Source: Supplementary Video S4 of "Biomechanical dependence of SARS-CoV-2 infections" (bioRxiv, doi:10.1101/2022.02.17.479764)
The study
The authors expose cultured human cells to lentiviruses carrying the SARS-CoV-2 Spike protein (pseudotyped viruses) and test how the stiffness and fibre density of the surface under lung epithelial cells affect infection.

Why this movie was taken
It is one of the quality-control movies of the virus preparations. The cells lack the receptor ACE-2; they are probably HEK 293T cells without added ACE-2, but the text does not name the line for this movie, nor which Spike version was used. The virus carries the gene for the fluorescent protein ZsGreen, so a cell that has been infected and expresses the gene should become green. The grey image is transmitted light without a nuclear dye; green is the fluorescence channel. Single panel, apparently from an automated incubator microscope (IncuCyte, 10x objective). The printed clock runs from day 0, 0:00 to day 2, 22:24, with about 36 distinct frames, so roughly 2 h apart; whether zero is the moment of virus addition is not stated. Field 1.70 x 1.27 mm, scale bar 300 µm.

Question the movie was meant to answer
Do cells without ACE-2 come to express ZsGreen after exposure to the pseudotyped virus, and if so, when and in how many cells?

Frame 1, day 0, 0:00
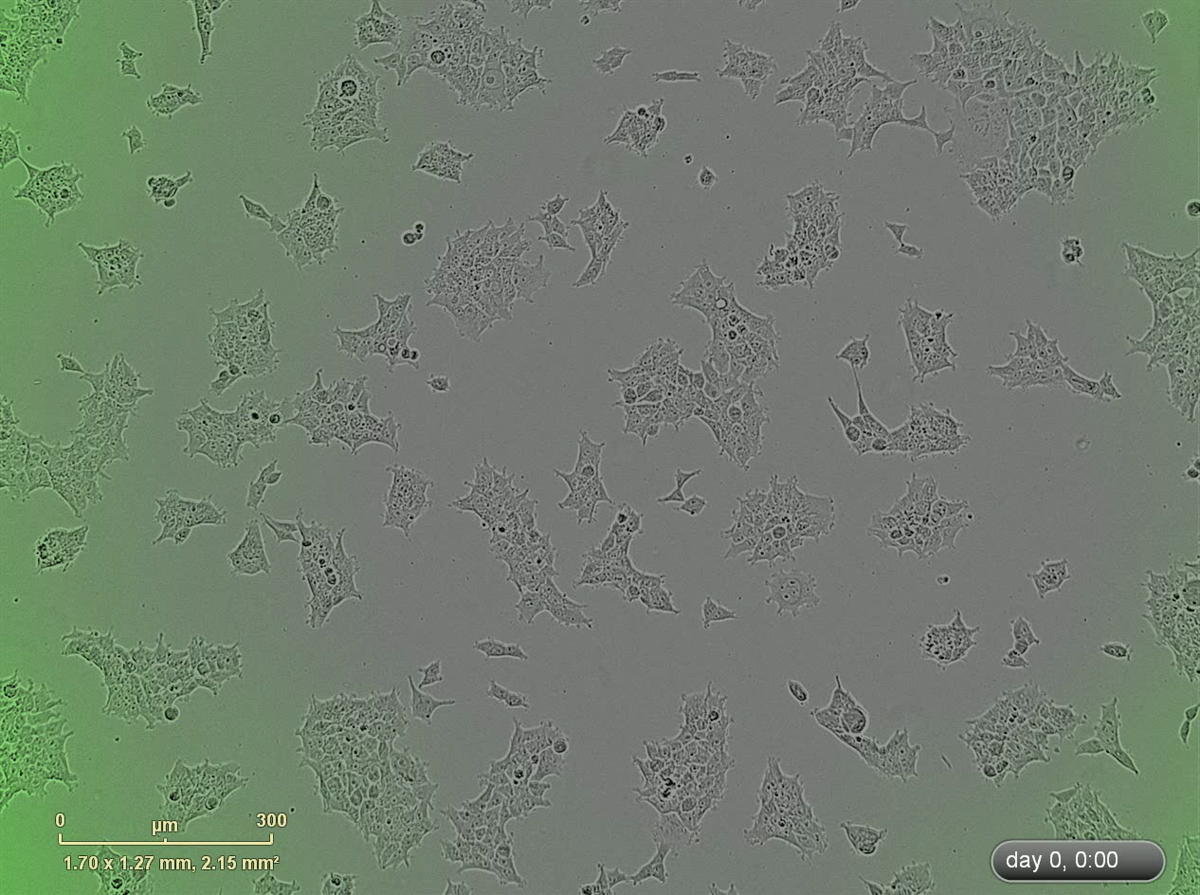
The cells here are human cells lacking ACE-2, probably HEK 293T, exposed to a lentivirus whose envelope carries Spike. In cells that have the receptor, Spike binds ACE-2, host proteases (TMPRSS2 at the surface or cathepsins in endosomes) cut and activate it, and the viral and cell membranes fuse. The core then enters, its RNA is reverse transcribed and integrated, and the cell makes ZsGreen, usually detectable only after many hours to a day or more. ZsGreen therefore reports the whole chain, not virus binding alone. Without ACE-2 the chain should fail at entry, so any bright cells would point to receptor-independent uptake, residual ACE-2, or reporter protein or plasmid carried over with the preparation.

At clock zero the cells are attached and apparently healthy, gathered in cohesive islands with short spiky edge protrusions, plus scattered single cells and pairs. Much of the surface is still bare, leaving room to proliferate. A few rounded cells could be dividing, loosely attached or dying; one frame cannot separate these. No cell stands out as expressing ZsGreen: the fluorescence toward the field's margins covers cells and bare ground alike, as uneven background would. This is the baseline for judging later expression.

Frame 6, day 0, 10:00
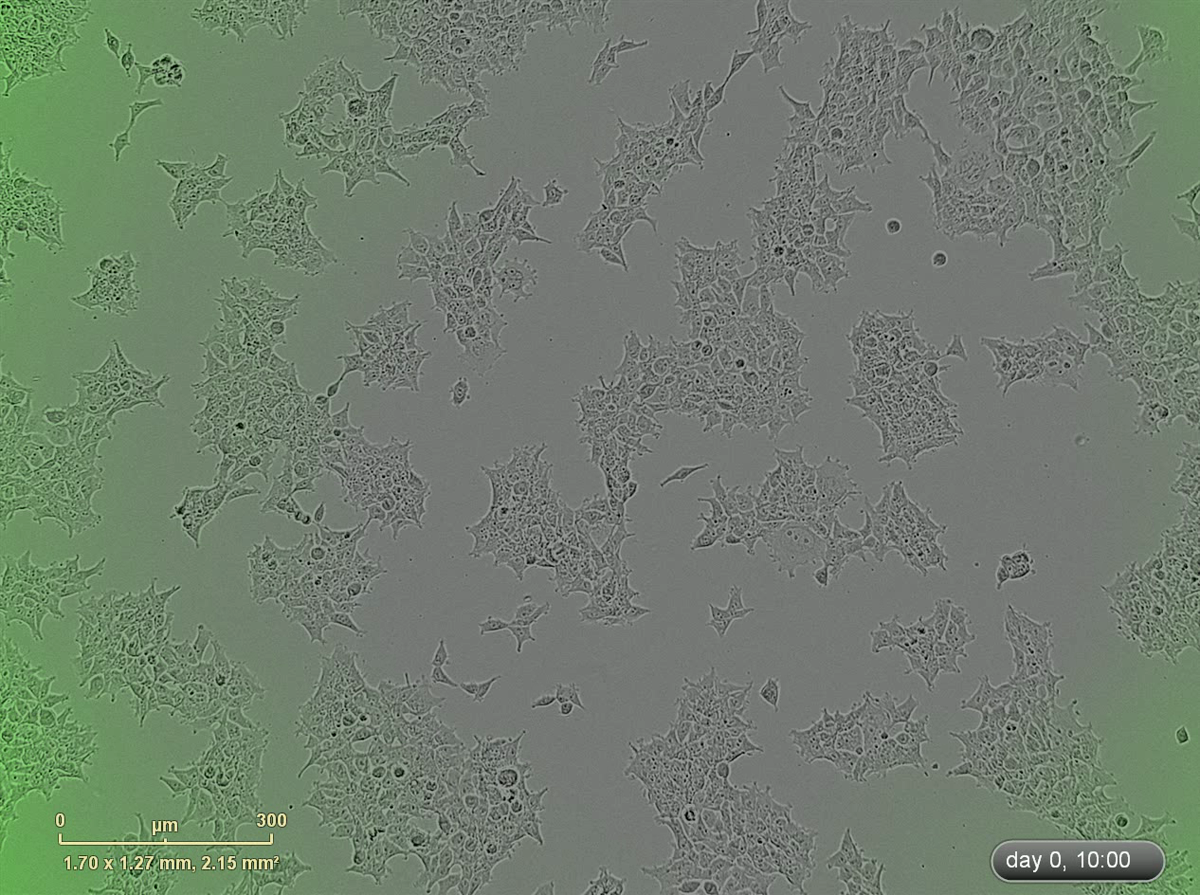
The islands are growing, crawling and joining into larger sheets, as healthy dividing cells would. Left of the field's center, two neighboring islands make contact within about 2 h, then the island above them joins, and by 8 to 10 h they form one continuous patch. Thin cell bridges and spiky protrusions mark the contacts, so actin-driven spreading probably brings edges together and cadherin-type adhesion holds them. Cell outlines persist inside the merged patches, which argues for adhesion rather than Spike-driven cell fusion. Bare ground falls from about 53% to 40% of the field and fewer cells sit alone. Division probably contributes alongside spreading and merging. Rounded cells appear and vanish between frames, fitting mitotic rounding, but at 2 h sampling single divisions cannot be followed.

No cell stands out with ZsGreen above the marginal background. In companion movies of the study, two cultures already show their first ZsGreen cells by 8 h on the same printed clock and more by 10 h, while a third shows none yet. So permissive cells can be bright this early, and the silence here is a first hint of an entry block, not proof. It also argues against bright reporter protein carried over with the preparation.

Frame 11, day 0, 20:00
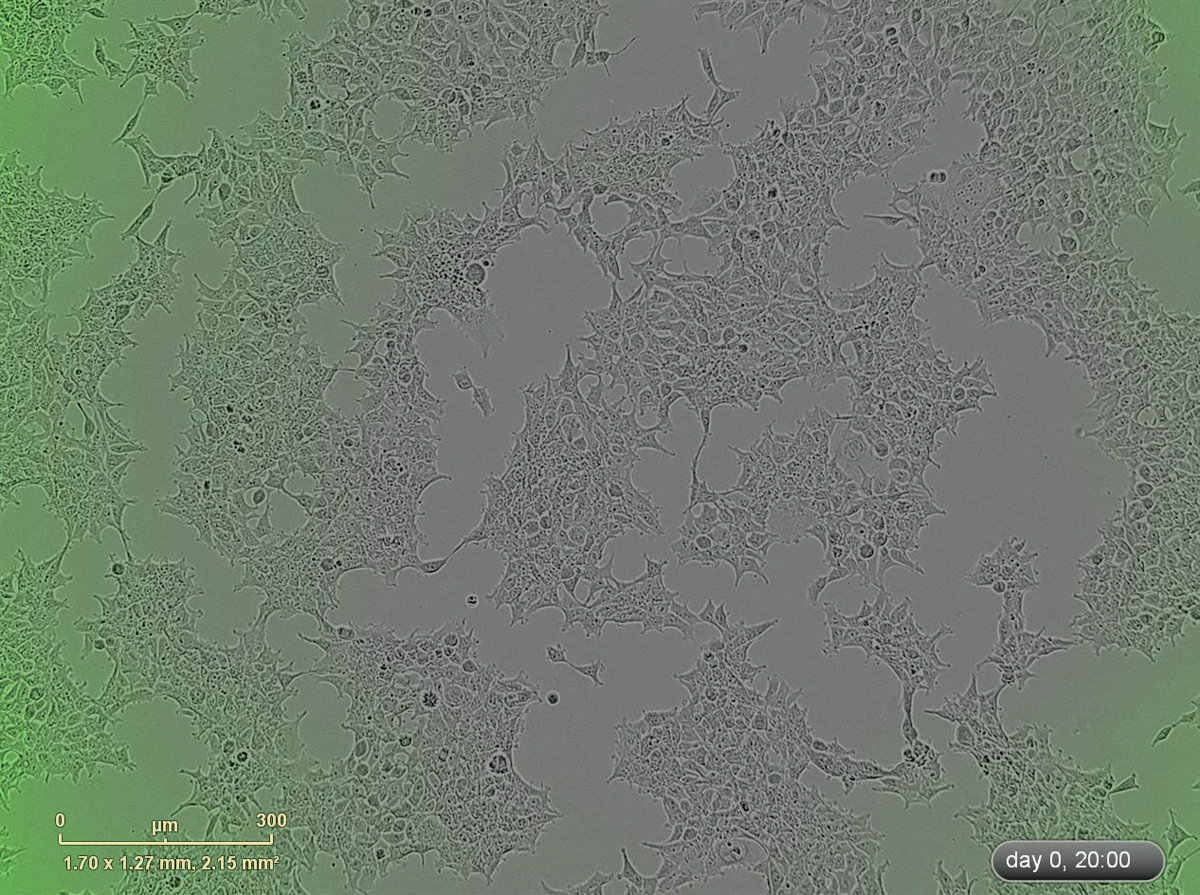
The cells are turning separate islands into a connected, net-like sheet, and the remaining bare ground is becoming bays and enclosed gaps. Left of center, cells first surround rounded openings, which have mostly filled in by 20 h. Neighboring cells probably crawl in behind lamellipodia, though actin cables pulling along the smooth gap edges could help. Merging alone would only rearrange the islands, yet bare ground also falls to about 23%, so proliferation probably contributes; HEK 293T cells typically double in about a day.

Rounding is reversible here. One compact clump near the right side flattens into a spiky colony and joins its neighbors, and a nearby island looks rounded and compact around 14 to 16 h before spreading again. That fits division or temporarily loosened adhesion better than death, and no widespread toxicity appears.

Still no cell stands out with ZsGreen above the background. By 20 h two companion cultures of the study hold many bright cells and the third has its first few, so a permissive culture on a similar schedule would be lighting up by now. The silence therefore favors blocked entry, although whether these cells received the same virus preparation is not stated.

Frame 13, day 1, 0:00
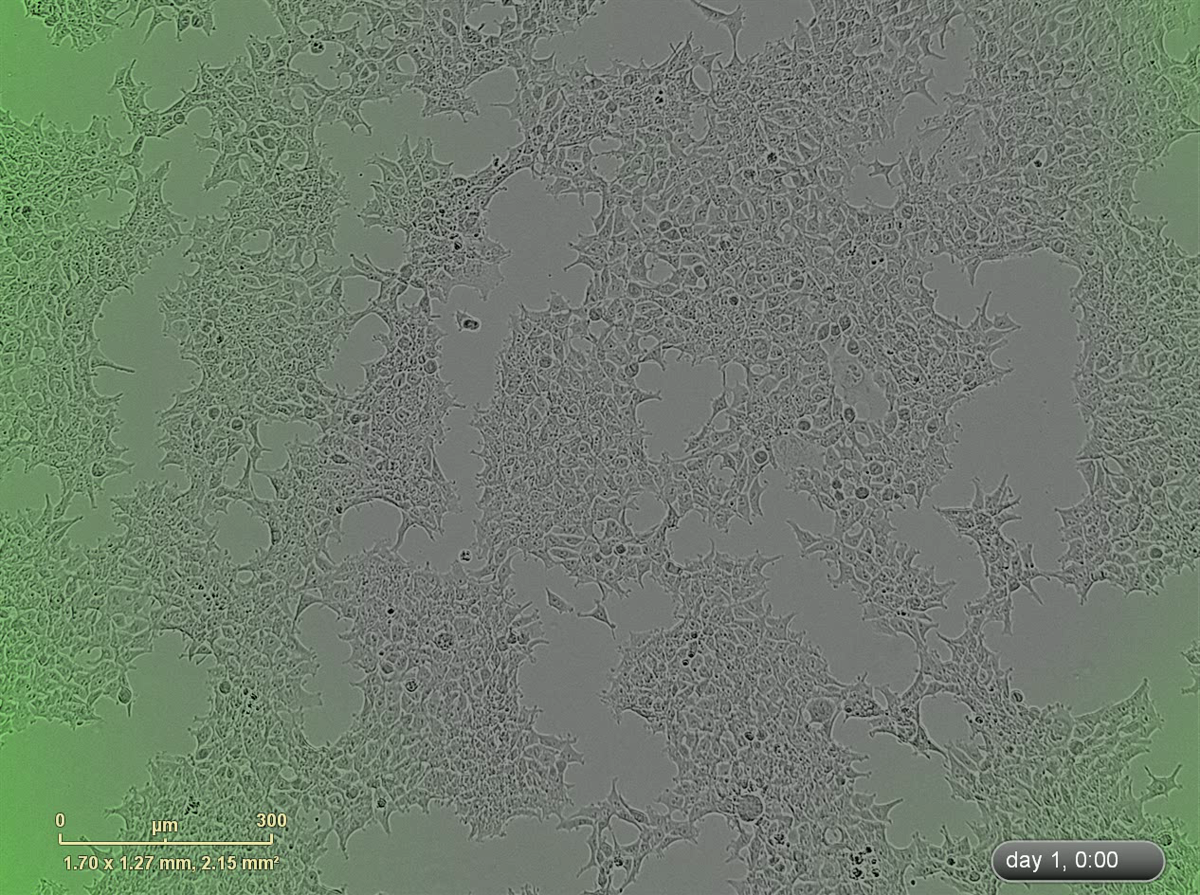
The cells keep tightening the network into a sheet, but they also pull it open in places. The central island becomes broadly continuous with its right-hand neighbor, leaving an enclosed gap, and by 24 h it also joins the colony below. At the left margin, neighboring islands merge too. Meanwhile the thin cell bridge at the central island's lower left is lost by 22 h, and rounded openings appear or widen within the left-hand sheet. Cells probably crawl outward while actomyosin tension pulls on weak contacts, so the filling of gaps is not one-way. Bare ground still falls, to about 16%, consistent with continued proliferation.

In the channel left of the central island, two spread cells give way to a compact, rounded pair, which could be dividing, retracting or dying.

No cell stands out with ZsGreen. Companion cultures of the study all contain bright cells at 24 h, many in two of them and a handful in the third, so this silence adds support for blocked entry. A slow or weak transduction could still appear later.

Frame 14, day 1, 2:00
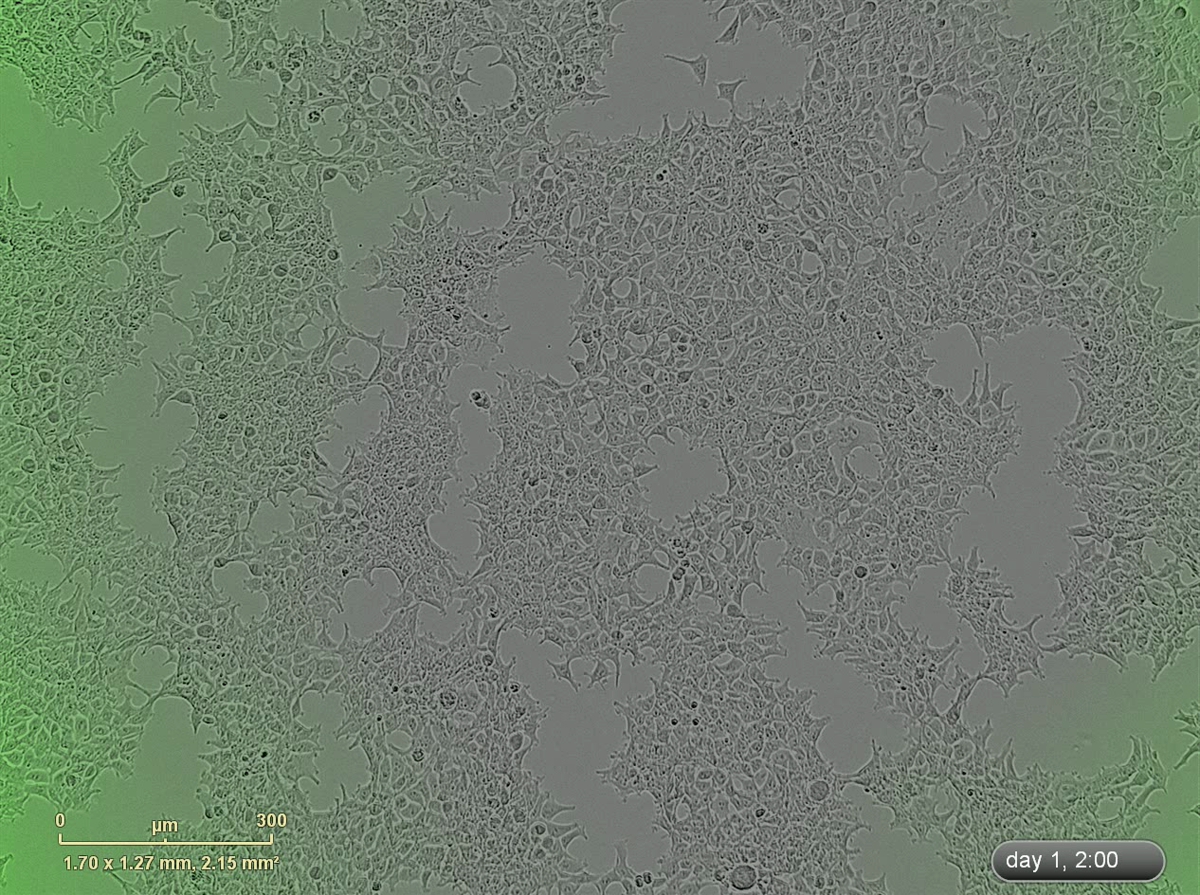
The cells are still proliferating and closing the network, and this interval offers better evidence for division. Several newly rounded cells within the left-hand sheets carry a dark bar across the middle, as a metaphase plate would, so mitotic rounding is now the likeliest explanation for many of the reversible round cells. The whole view has shifted between frames, so I compare gaps by their neighboring cells. On that basis, cells narrow the long channel left of the central island and appear to bridge its lower end, while the enclosed central gap persists. The compact pair beside that channel remains rounded and looks more fragmented, making death more likely than division there.

A few unusually large round cells near the bottom persist. Transformed lines often produce polyploid or multinucleate cells, so these alone are not evidence of Spike-driven fusion.

No cell stands out with ZsGreen; the marginal signal did not move with the cells, confirming it as background.

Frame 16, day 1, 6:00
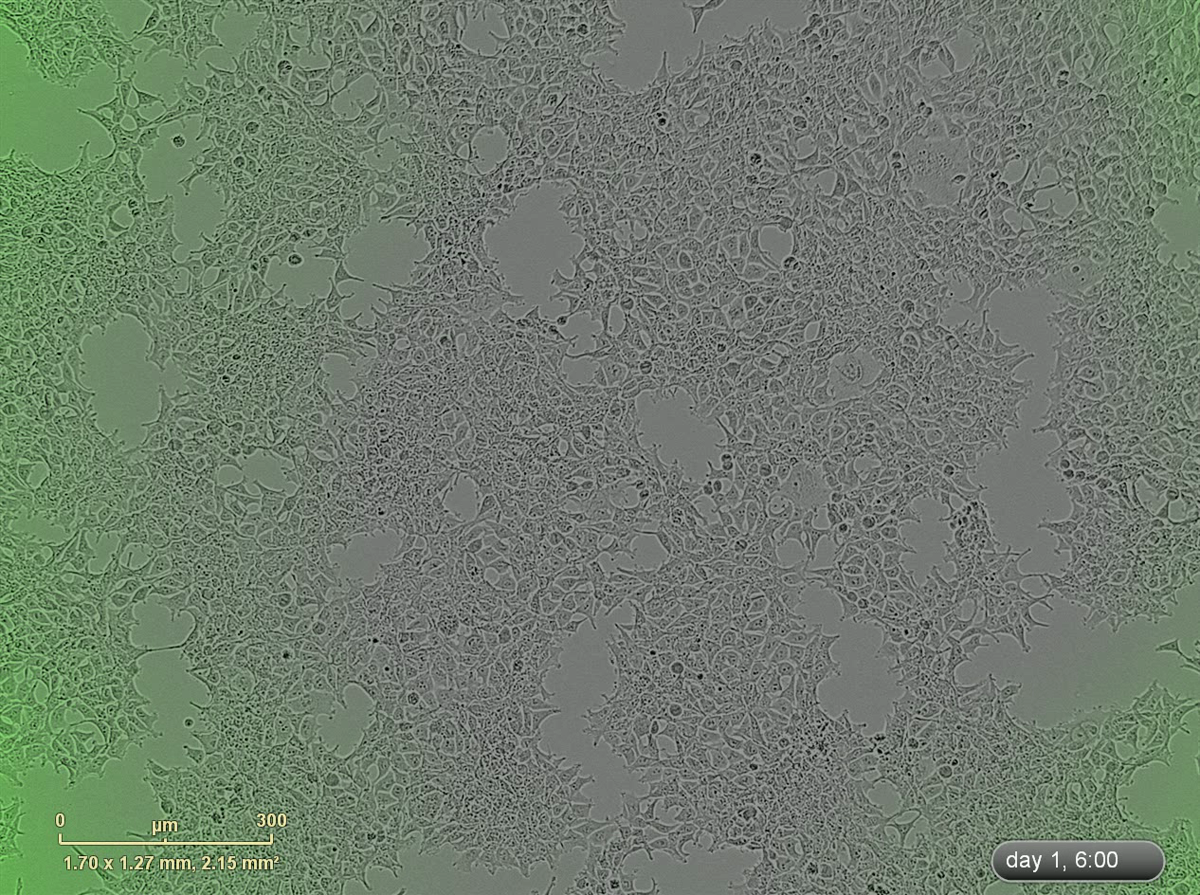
The cells are still sealing the sheet, fastest where two edges face each other across narrow ground. Allowing for another shift of the view, the channel left of the central island has mostly closed by 28 h, and at 30 h only a small enclosed opening remains. Opposing edges probably met by crawling and then adhered. The compact, fragmented pair can no longer be identified there, so whether it detached or was covered is unknown. Farther left, cells bridge another long channel, leaving a rounded gap, while the right-hand corridor narrows.

The broader central gap persists, and an opening widens in the left-hand sheet beside a rounded cell, so tension or cell retraction still opposes spreading. Other round cells remain scattered through the sheets, consistent with ongoing division; a few dark, granular clusters may be dying cells, but the culture stays healthy overall.

No cell stands out with ZsGreen. Silence at 30 h in growing cells makes poor health an unlikely reason and further favors blocked entry. Companion cultures of the study express ZsGreen well before this time, so the method can detect it; inactive virus in this particular well remains possible, because a shared preparation is not stated.

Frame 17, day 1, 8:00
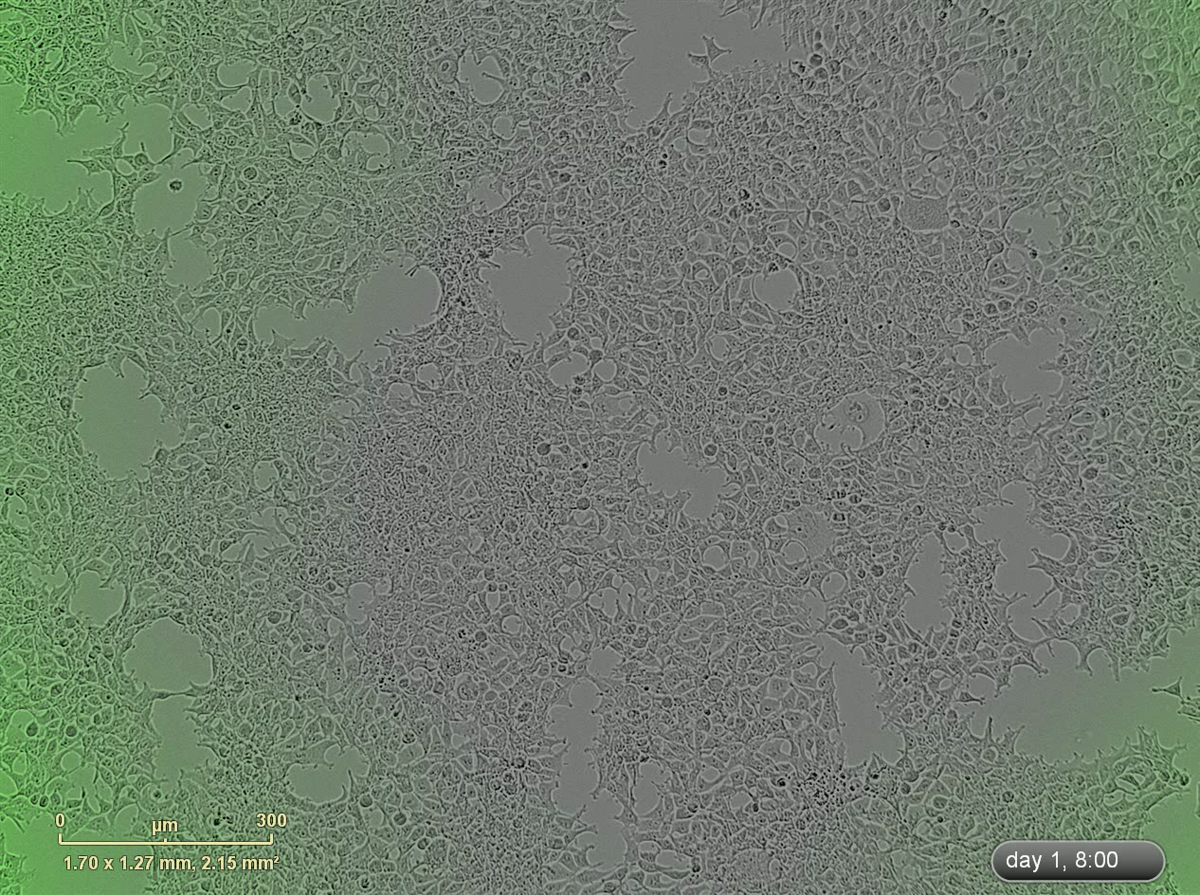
The cells are still sealing the sheet, but one contact gives way. Allowing for another shift of the view, cells from both sides of the right-hand corridor have met across its middle, cutting it into two enclosed gaps; a thin strand of cells already separated its lower end from the open bay below. The central gap and the channel below it narrow, and small openings in the left-central sheet mostly fill. In the upper left, a new thin bridge divides one elongated gap. Nearby, the slender cells that separated several small openings no longer span them, leaving one larger opening with a smooth, rounded far edge. Actomyosin tension probably pulled these few stretched cells off their neighbors, whereas broad fronts advance together and hold.

A round cell in that opening can no longer be identified; it may have respread or detached. Another, in the gap above, stays round and dark, so it may be dying.

No cell stands out with ZsGreen at 32 h, which modestly extends the evidence for blocked entry.

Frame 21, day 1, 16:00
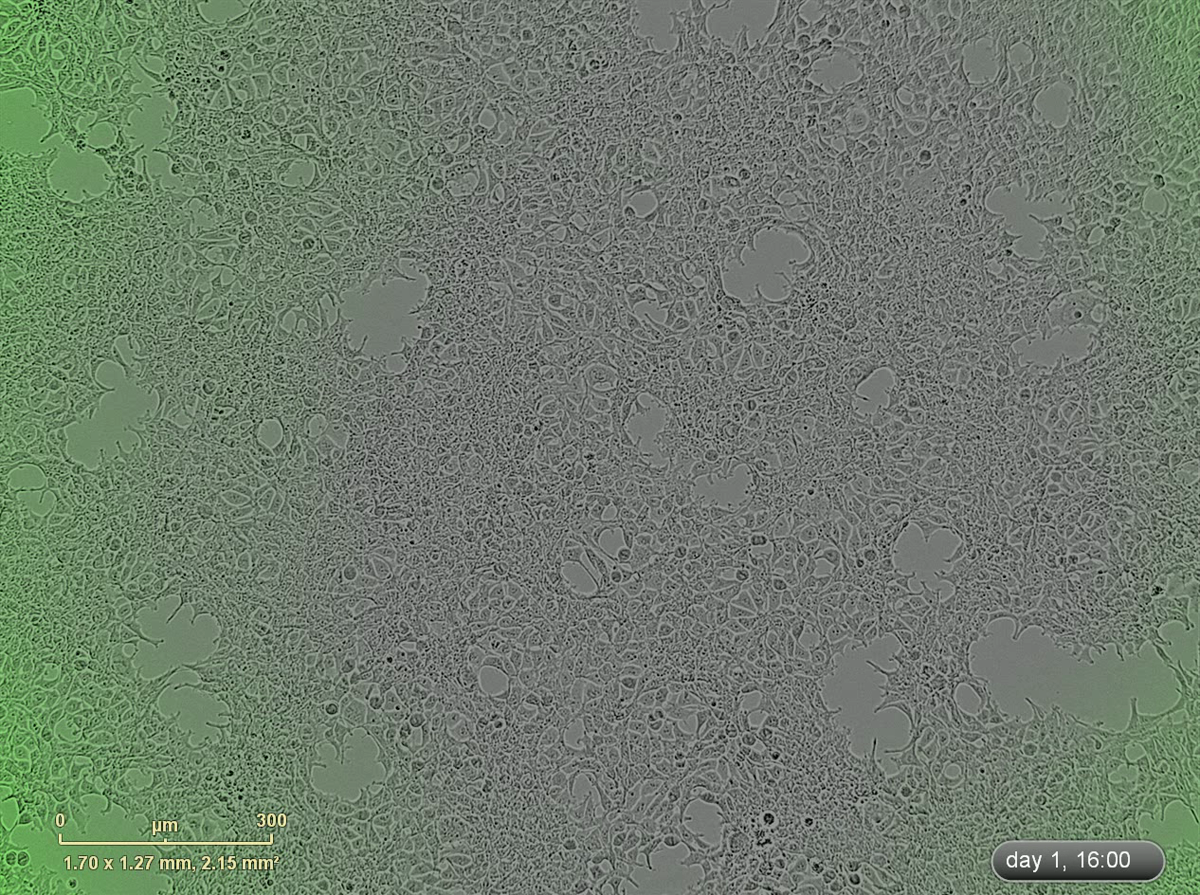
The cells are now close to confluence, covering about 97% of the field, and most remaining gaps shrink as their edges advance together. In the left-central sheet, the opening just right of the elongated gap closes by about 38 h, while the elongated gap loses its narrow tail and becomes compact. Two openings in the upper left fill in completely. Crawling probably does most of this, and continued division supplies the cells.

Retraction still opposes closure. Right of center, an unusually broad, thin cell, some 75 µm across with one large granular body that is probably its nucleus, draws back from a small opening. The opening grows from about 50 to 80 µm wide between 32 and 34 h, with spikes along that cell's edge, probably retraction fibers, then shrinks to about half its peak area by 40 h as the broad cell is lost from view and neighbors close in. One such thin cell may be a weak spot in the sheet.

The dark round cell stays unspread as its gap fills; by 36 h a granular, clumped body lies nearby, making death likelier, although its identity is uncertain. Dying cells remain few.

No cell stands out with ZsGreen. With companion cultures of the study expressing it long before 40 h, delayed expression becomes unlikely, but inactive virus in this well remains possible.

